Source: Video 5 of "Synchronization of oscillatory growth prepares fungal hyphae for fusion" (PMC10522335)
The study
The authors film living hyphae of the nematode-trapping fungus Arthrobotrys flagrans, alone or near another hypha, with fluorescently tagged signalling and growth proteins. They ask how communication between hyphae begins and is coordinated, and compare the films with a mathematical model.

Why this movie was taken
It follows one protein in two hyphae that are close to each other. Green is SofT tagged with GFP (the caption says GFP-SofT, the text SofT-GFP), a putative signalling protein of unknown molecular function that is needed for cell fusion in filamentous fungi. No other marker is shown. Hyphae grew on thin low-nutrient agar with 1 µM CaCl2 and were imaged by confocal microscopy (63× oil objective). One view; the opening frame carries a text label at left, and the displayed picture is much smaller in the last frame, which is a change of presentation and not of the cells. Printed clock 00:00 to 16:25, apparently min:s (unit not printed). Scale bar 1 µm.

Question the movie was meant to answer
Where is SofT in each hypha, and does its distribution change over time while the two hyphae are near each other?

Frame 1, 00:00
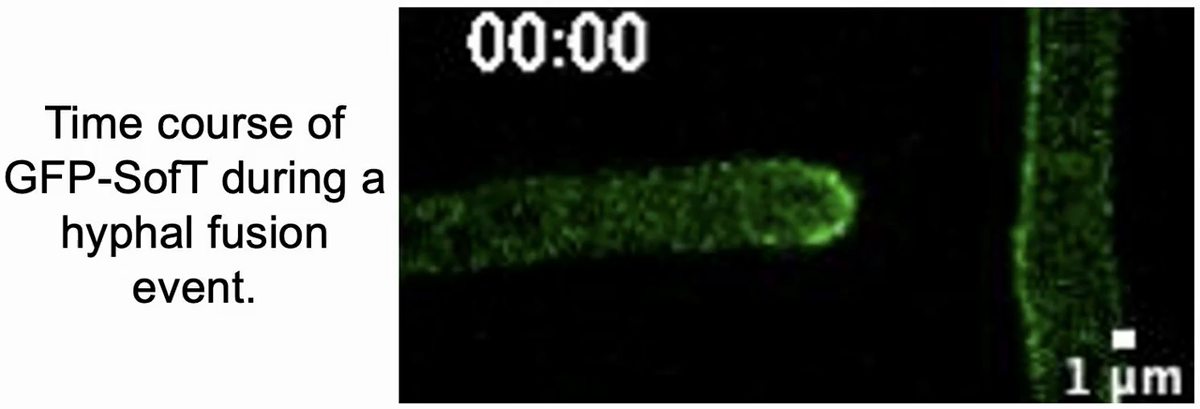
Two hyphae of *A. flagrans* are approaching a possible fusion: one points its growing tip at the flank of another, and a gap of roughly 7 µm still separates them. A hypha extends at its apex, where secretory vesicles deliver membrane and wall material. Before fusing, it must recognise a compatible partner, steer toward it, stop at contact, then dissolve the wall between them, which joins the cytoplasm into a network. In *Neurospora crassa*, related germlings take turns: the SofT homologue SO and the MAP kinase MAK-2 alternate at the two facing tips every few minutes, probably so that each cell sends while the other listens.

GFP-SofT here tests whether such a dialogue also occurs between a tip and a hyphal side, which has no apex of its own. At this moment SofT is already polarised in the approaching hypha, lining the membrane region of the apical dome as a crescent above a grainy cytoplasmic pool. The other hypha also carries more SofT along the edge facing the tip than along its far edge, but as a long line rather than a focused patch. One frame cannot show whether either pool oscillates, or whether that lateral line is a response to the neighbour.

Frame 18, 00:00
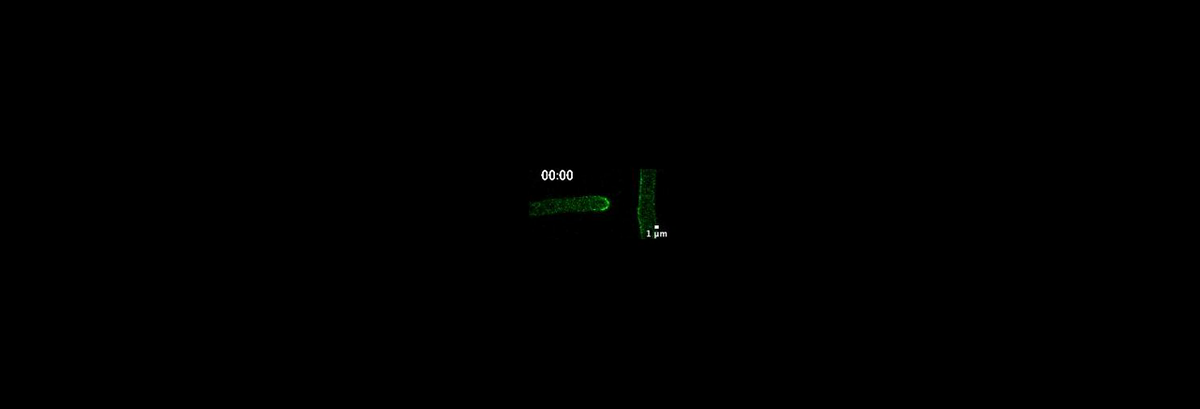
The hyphae have done nothing new: no biological time has passed, since the clock still reads 00:00 and only the displayed size has shrunk. GFP-SofT still lines the apical dome of the approaching hypha and, more weakly, the facing side of its neighbour, with the same gap between them. This is the same moment shown again, so it does not show that either pool is stable. The smaller display also makes the faint lateral pool harder to judge, so dimming there should not be read as SofT leaving the membrane.

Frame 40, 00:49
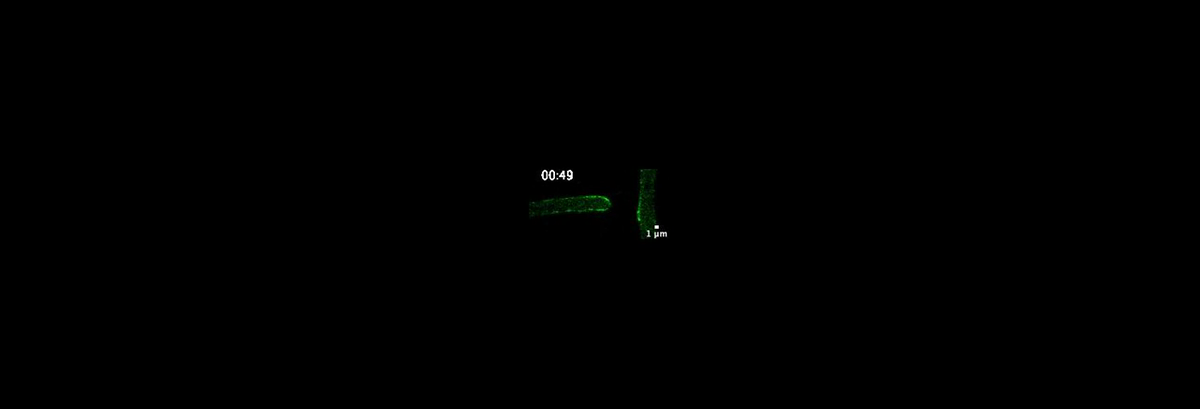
SofT has left and then reloaded the neighbour's membrane within 49 s, while in the approaching hypha it has spread from the apex back along the flanks. In the approaching hypha, the apical crescent lengthens into lines along both flanks from 00:19 over a thinning cytoplasmic pool, and by 00:49 the extreme tip is weaker than the flanks. In the neighbour, the long facing line is gone by 00:19-00:29; a short patch then appears at 00:39 on a slight bulge almost opposite the tip, and it is brighter still at 00:49.

This is probably existing SofT exchanging between cytoplasm and membrane, since synthesis of new protein would be slow on this timescale. A focal patch on a hyphal side suggests that the neighbour is polarising locally toward the tip without yet having an apex of its own. The neighbour was empty while the apex was brightly loaded and filled as SofT moved rearward in its partner, which fits turn-taking with overlap, but one interval cannot establish an oscillation. Because one edge cleared while the other stayed sharp, a focus shift does not explain it. The tip advanced by no more than about 0.2 µm, and the hyphae remain clearly separated, so this precedes contact.

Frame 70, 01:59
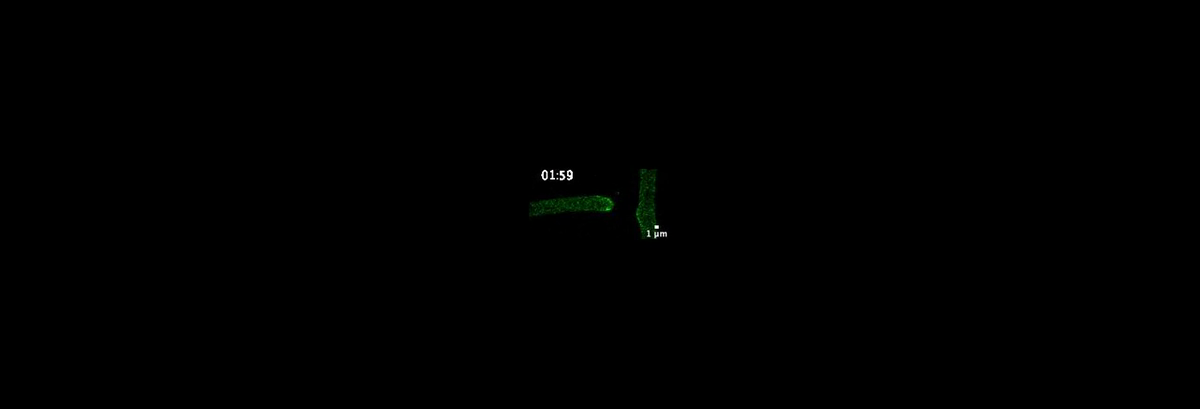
SofT has left much of the cell periphery in both hyphae, then returned to the approaching apex. That hypha lost its flank lines between 00:49 and 01:09 while its interior became more evenly filled; an apical crescent began to re-form at 01:39-01:49 and persists at 01:59. In the neighbour, the focal patch dimmed by 01:19, then SofT loaded again as a longer line along the facing side at 01:29-01:49, and that line has faded to a weak, dotted edge by 01:59.

The fuller cytoplasm suggests release from the membrane rather than bleaching. The neighbour's second, broader loading came while its partner was mostly cytoplasmic, and it faded as the apex filled, so the two are in opposite states for part of the time. The overlapping losses around 01:09-01:19 show that this is not clean antiphase.

Growth continues: the tip has advanced roughly 0.8 µm, and the neighbour's bulge looks more angular, probably an early outgrowth toward the tip. A gap of about 5 µm remains, so any coordination must act across it, presumably through a diffusible signal.

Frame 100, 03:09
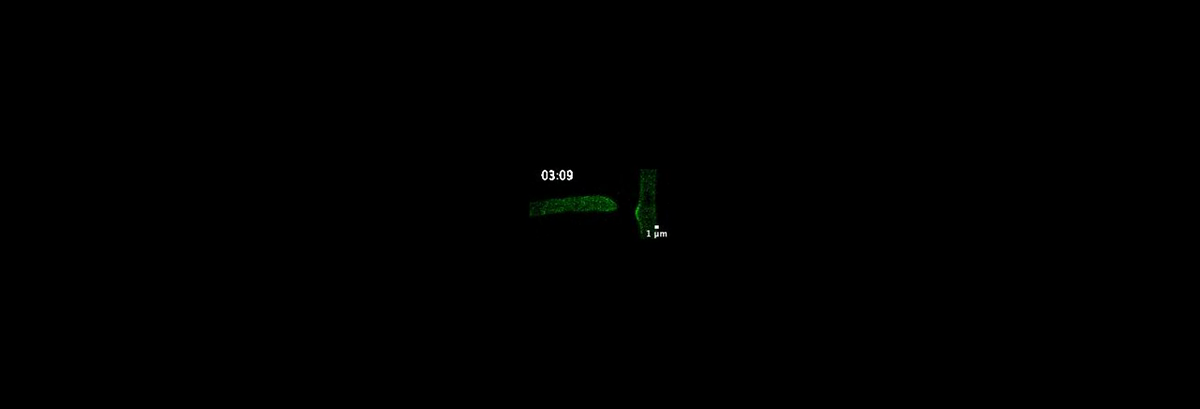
The two hyphae are now in clearly opposite SofT states, and the approaching hypha has repeated its earlier sequence. By 02:29 its patchy apical crescent had become a strong lining around the dome and along both flanks, with a darker interior. By 03:09 that lining is nearly gone and the cytoplasm is fuller, so SofT is probably cycling between membrane and cytoplasm. Similar flank lining appeared at 00:49, suggesting a cycle of roughly 100 s.

The neighbour's lateral patch was already rebuilding at 02:29 and is now a bright crescent on its bulge. Its rise therefore overlaps the tip's membrane phase and outlasts it: alternation with a lag, rather than a clean switch. Because one hypha lost its edge while the other sharpened hers, a shared focus shift is a less likely cause.

The tip advanced about 0.7 µm, narrowing the gap to about 4.5 µm, and its dome now leans slightly toward the bulge, perhaps early steering.

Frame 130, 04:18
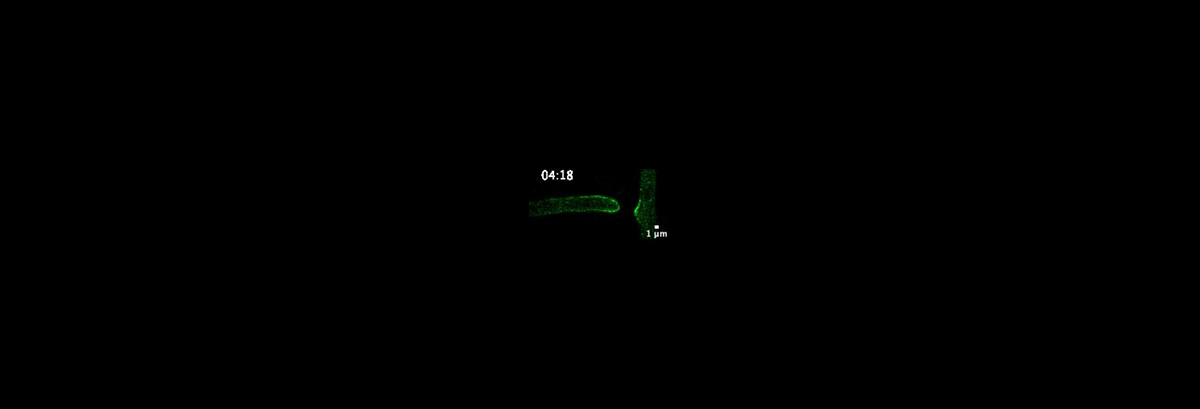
SofT has reloaded onto the approaching hypha's membrane for a third time, and the order is now visible: it begins as a small apical spot at 03:19, becomes a short crescent by 03:39, and lines the dome and both flanks by 04:18 as the interior darkens. Flank lining at 00:49, 02:29 and now 04:18 supports a cycle of roughly 100-110 s. The apex-first spread argues against a focus shift and suggests recruitment from the cytoplasm, probably self-reinforcing until the free pool runs low and release follows.

In the neighbour, the lateral patch stays strong at 03:19, shrinks by 03:39 as its cytoplasm fills, and is bright again by 04:18. Its rhythm therefore seems similar but delayed, with both membrane phases overlapping now, so each hypha probably influences the other's timing rather than simply silencing it.

The tip advanced about 0.6 µm and the bulge is more pointed, leaving a gap of about 4 µm.

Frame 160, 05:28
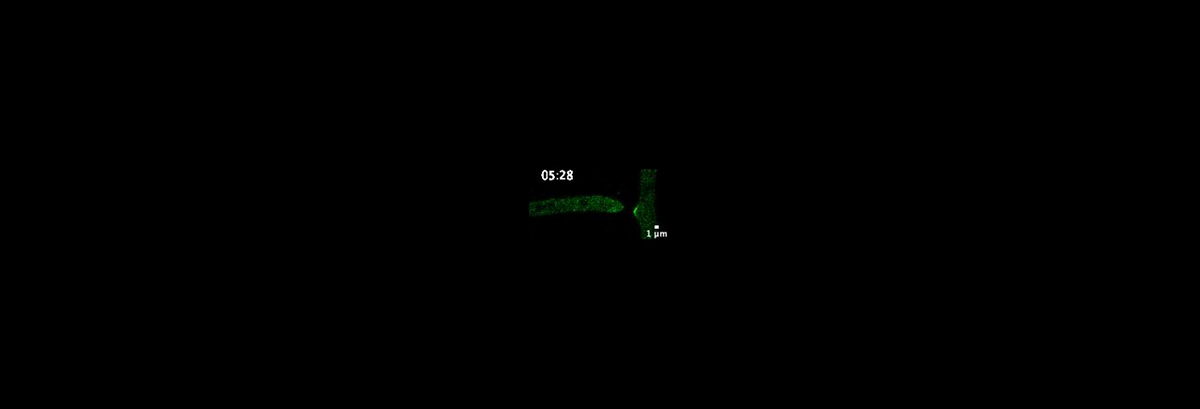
SofT has been released from the membrane of both hyphae, and only the neighbour has since clearly reloaded it. By 04:48 the approaching hypha has lost its dome and flank lining and its cytoplasm is fuller, while the neighbour's patch is reduced to faint dots and is gone by 05:08. From 05:18 the neighbour loads again, and by 05:28 it carries a compact patch at the point of its bulge, but the tip's SofT is still mostly cytoplasmic. The shared "off" state again shows that one hypha need not load as the other releases, and this patch shows that the neighbour can load without a matching phase in its partner.

A 100-110 s cycle predicted an apical crescent by about now, so the tip's rhythm is less regular than I proposed. The neighbour began loading at about 02:29, 04:08 and 05:18, so its latest interval, roughly 70 s, is shorter than the one before and shorter than the tip's.

The tip advanced about 0.7 µm, tapering and curving toward the patch, while the bulge extended slightly. The gap is now roughly 2-2.5 µm, probably reflecting mutual attraction.

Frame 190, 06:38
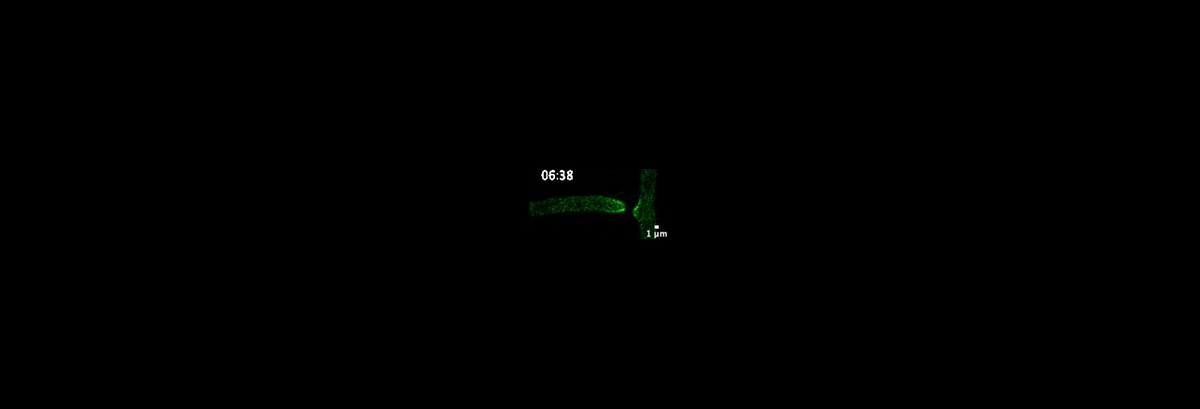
SofT has completed another loading of the approaching hypha's membrane and is starting to come off again. After staying cytoplasmic until about 06:08, it reappears around the tip at 06:18, and at 06:28 it lines the dome and the flanks just behind it over a darker interior. Ten seconds later the flank lines are fainter and broken and the cytoplasm is fuller, so release takes only seconds once it starts.

Flank lining near 00:40, 02:29, 04:18 and now 06:28 puts the intervals at about 110, 110 and 130 s. The tip's cycle is therefore probably persisting but lengthening, and the late loading was a delay rather than a lost rhythm.

The neighbour released its compact patch by 06:08 and loaded a new one from 06:18, which has spread onto the shoulders of the bulge and is still strong at 06:38 as the tip starts to lose its lining. Its last two loadings came about 60-70 s apart, one without the tip and one alongside it, so its rhythm is not tied one-to-one to its partner's. The shared loading again argues against strict alternation.

The tip advanced about 0.5-0.7 µm, leaving a gap near 2 µm.

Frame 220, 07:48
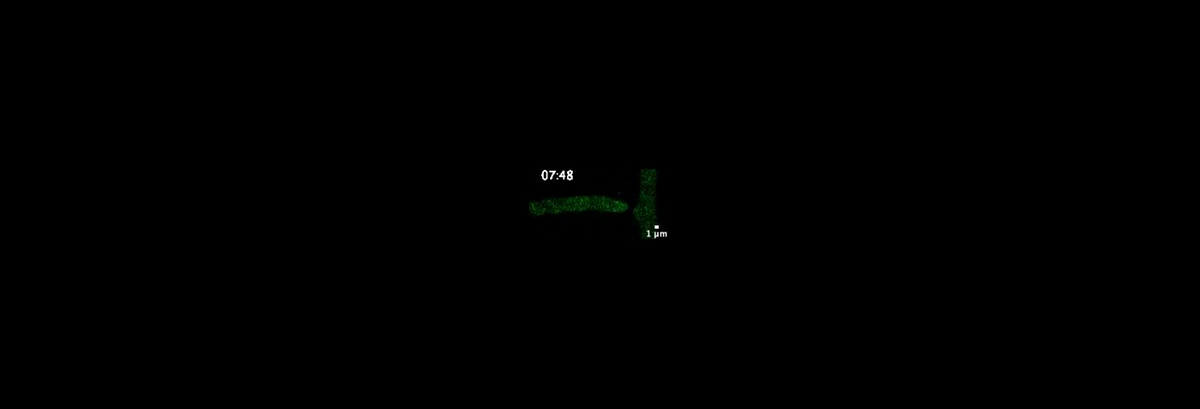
SofT has come off the membrane of both hyphae and is now mostly cytoplasmic in each. By 06:48 the approaching hypha has lost its flank lining, and by 07:08 its dome lining too, leaving an interior filled with grainy signal; the neighbour's bulge turns dotted at 06:48 and loses its bright edge by 06:58. From then until 07:48 neither carries a clear crescent, with only a few specks near the tip. Loss in both hyphae could suggest a focus shift, but their outlines and the bulge remain visible, so release is more likely.

For the tip, a late reloading fits the lengthened cycle, which would put the next flank lining near 08:30. The neighbour loaded at 04:08-04:38, 05:18-05:38 and 06:18-06:38, so a patch was due soon after 07:18; its run of loadings about 70 s apart has been interrupted. Both hyphae now share the longest quiet phase so far, which could mean that their rhythms are being reset at close range.

The tip still advanced roughly 0.4 µm, leaving a gap near 1.5 µm. Growth therefore does not need a visible SofT crescent at every moment.

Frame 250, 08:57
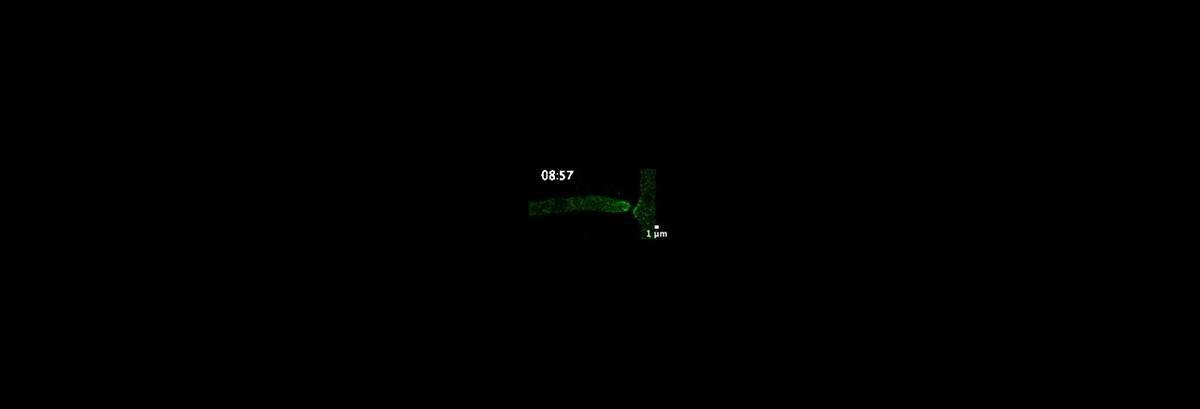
SofT has loaded onto the facing membranes of both hyphae, the approaching tip first, and that tip has also begun to release it first. A small crescent re-forms at the apex at 08:27 after a quiet phase of well over a minute; the neighbour's bulge follows at 08:37. By 08:47 SofT lines the tip's dome and the flanks just behind it over a darker interior, while a crescent covers the neighbour's bulge and its shoulders. Ten seconds later the tip's flank lines are weaker and its cytoplasm fuller, whereas the neighbour's crescent is thinner but still distinct. The signal sharpened mainly at the two facing sites, not along the rear flanks or the neighbour's far edge, which favours local recruitment over a focus shift.

The neighbour therefore loads and releases some 10-20 s after the tip, which points to a short lag rather than exact synchrony or alternation. Flank lining at 08:37-08:47 puts the tip's latest interval near 130 s, as long as the one before.

The tip advanced roughly 0.5-0.7 µm, leaving a gap of 1 µm or slightly less. The cytoplasms remain separate, with no visible contact.

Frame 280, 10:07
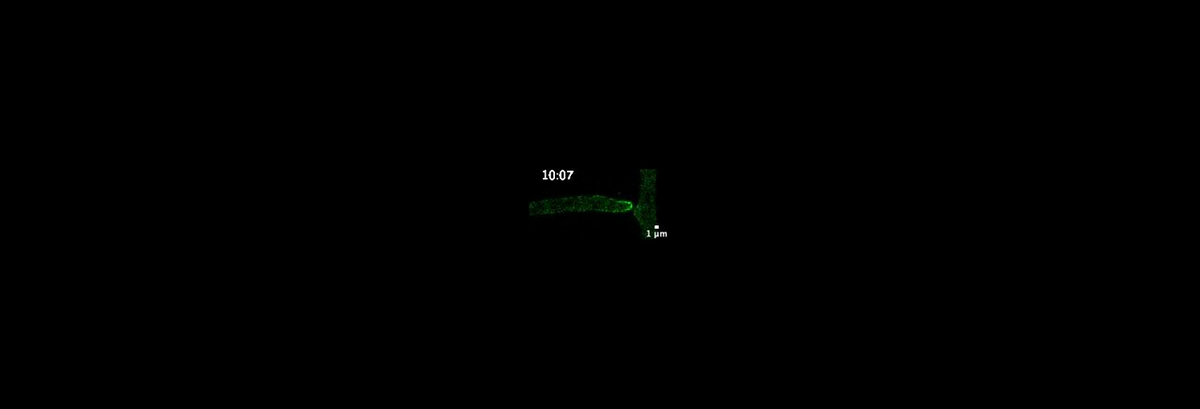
SofT has left and reloaded the approaching tip while its neighbour has released most of its own, so the two facing sites are again in opposite states. The tip was empty at 09:17, its SofT grainy and cytoplasmic. From 09:27 a crescent re-forms at the apex; by 09:37 it is intense, and it is held there until 10:07, when faint lines start to run back along the flanks. The neighbour also brightened across its bulge at 09:37, but that edge faded by 09:57 to a faint, dotted line over an evenly filled cytoplasm. Because one membrane stayed sharp as the other lost signal, a shared focus shift is unlikely.

The two hyphae loaded together at 09:37 and then diverged, which suggests two coupled but imperfectly locked rhythms rather than synchrony. The apex reloaded only about 60 s after its previous crescent at 08:27, so the cycle is not simply lengthening, but SofT has stayed apical for about 40 s before spreading, longer than before.

The tip advanced about 0.4 µm toward the bulge, leaving a dark gap near 0.5 µm. Since SofT does not mark the walls, these may already be touching, but nothing shows the cytoplasms joining.

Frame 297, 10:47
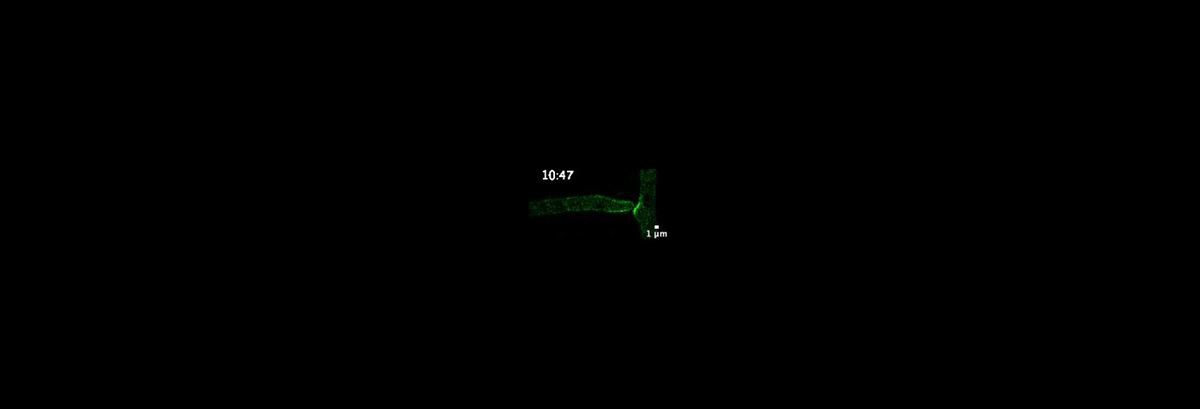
SofT has switched sides at the point of near-contact: the neighbour began loading the bulge surface facing the tip at 10:17, and its bright crescent persists at 10:47 after the approaching hypha has cleared much of its apex. That hypha has not fully released its SofT, which now lines both flanks, strongest just behind the tip and extending far back over a darker interior. The pool therefore seems to load apex-first, spread rearward and leave the apex first. Opposite changes at two adjacent membranes argue against a focus shift and support alternation with overlap, since at 10:17 both faces were loaded.

The flank lining has been strong since 10:27, about 110 s after the previous one, within the earlier range.

The tip advanced only about 0.2-0.3 µm and almost meets the bulge's shoulder, so the walls are probably touching. Persistent exchange suggests that the dialogue continues up to contact; a distinct SofT-lined boundary gives no sign of fusion.

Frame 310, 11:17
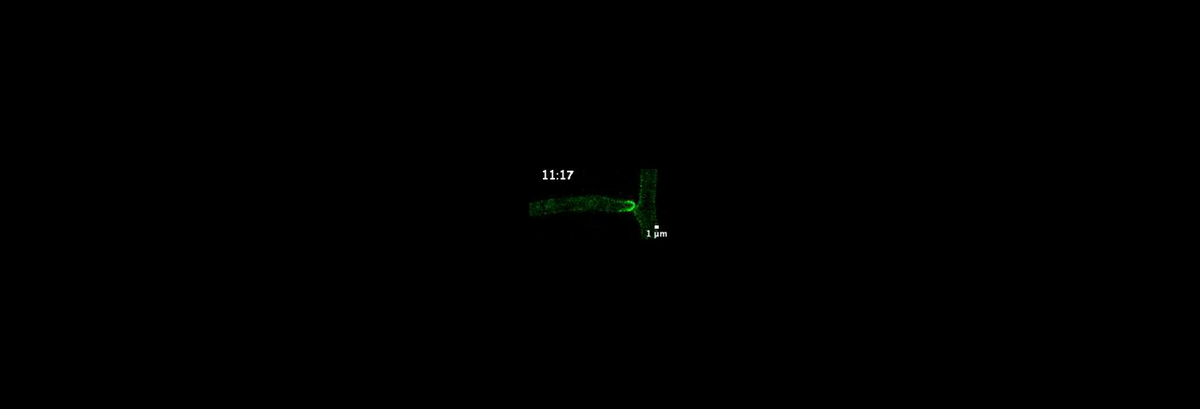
SofT has switched sides again within 30 s, now at the apparent contact site. The approaching hypha has cleared its long flank lines by 10:57, its interior is fuller, and from 11:07 a bright crescent wraps its apex and the wall just behind it. The neighbour's crescent fades over the same 20 s, leaving weak dots along both its edges. Those dots may be SofT spreading along the membrane before release, as in the approaching hypha, but they are faint.

The tip has shed its rearward pool while recruiting afresh at the apex, so release and reloading can follow almost directly. Its crescent began about 100 s after the one at 09:27, so apparent contact has not visibly changed the pace of the cycle.

This full exchange strengthens the case for alternation at close range. The tip advanced at most a few tenths of a micrometre and seems to abut the bulge's shoulder. Its intact SofT-lined dome, and the hyphae's opposite states, suggest that they have not fused.

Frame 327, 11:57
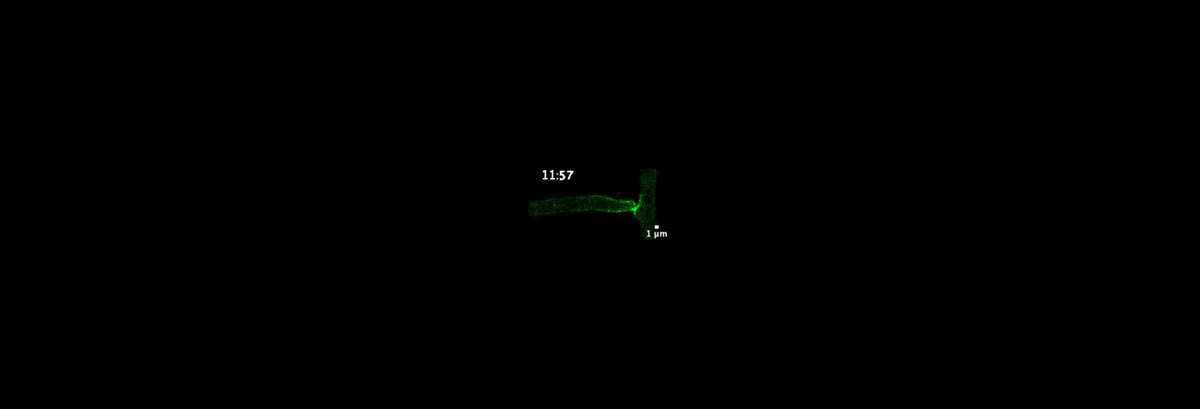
SofT has spread from the approaching apex back along both flanks, and the neighbour has reloaded its facing membrane, which restores the arrangement of 10:47. The apical crescent held until 11:37; from 11:47 it gives way to flank lines running far back over a thinner cytoplasmic pool. In the neighbour, dots along both edges have been replaced by a line on the bulge and one shoulder, with little on the far edge.

The flank lines began about 100 s after those that began near 10:07, so the cycle keeps its pace at contact. The neighbour was also loaded in the flank stages near 00:49, 04:18, 06:28 and 08:47, so its loading probably accompanies the tip's rearward spread. That suggests coupling with a stable lag, better than my simple "switching sides".

The brightest signal sits where the tip meets the bulge, but two closely apposed membranes could blur together there, so it cannot be assigned to one hypha. The tip hardly advanced, and its dome is no longer distinct because SofT has largely left the apex. Nothing shows that the wall has opened.

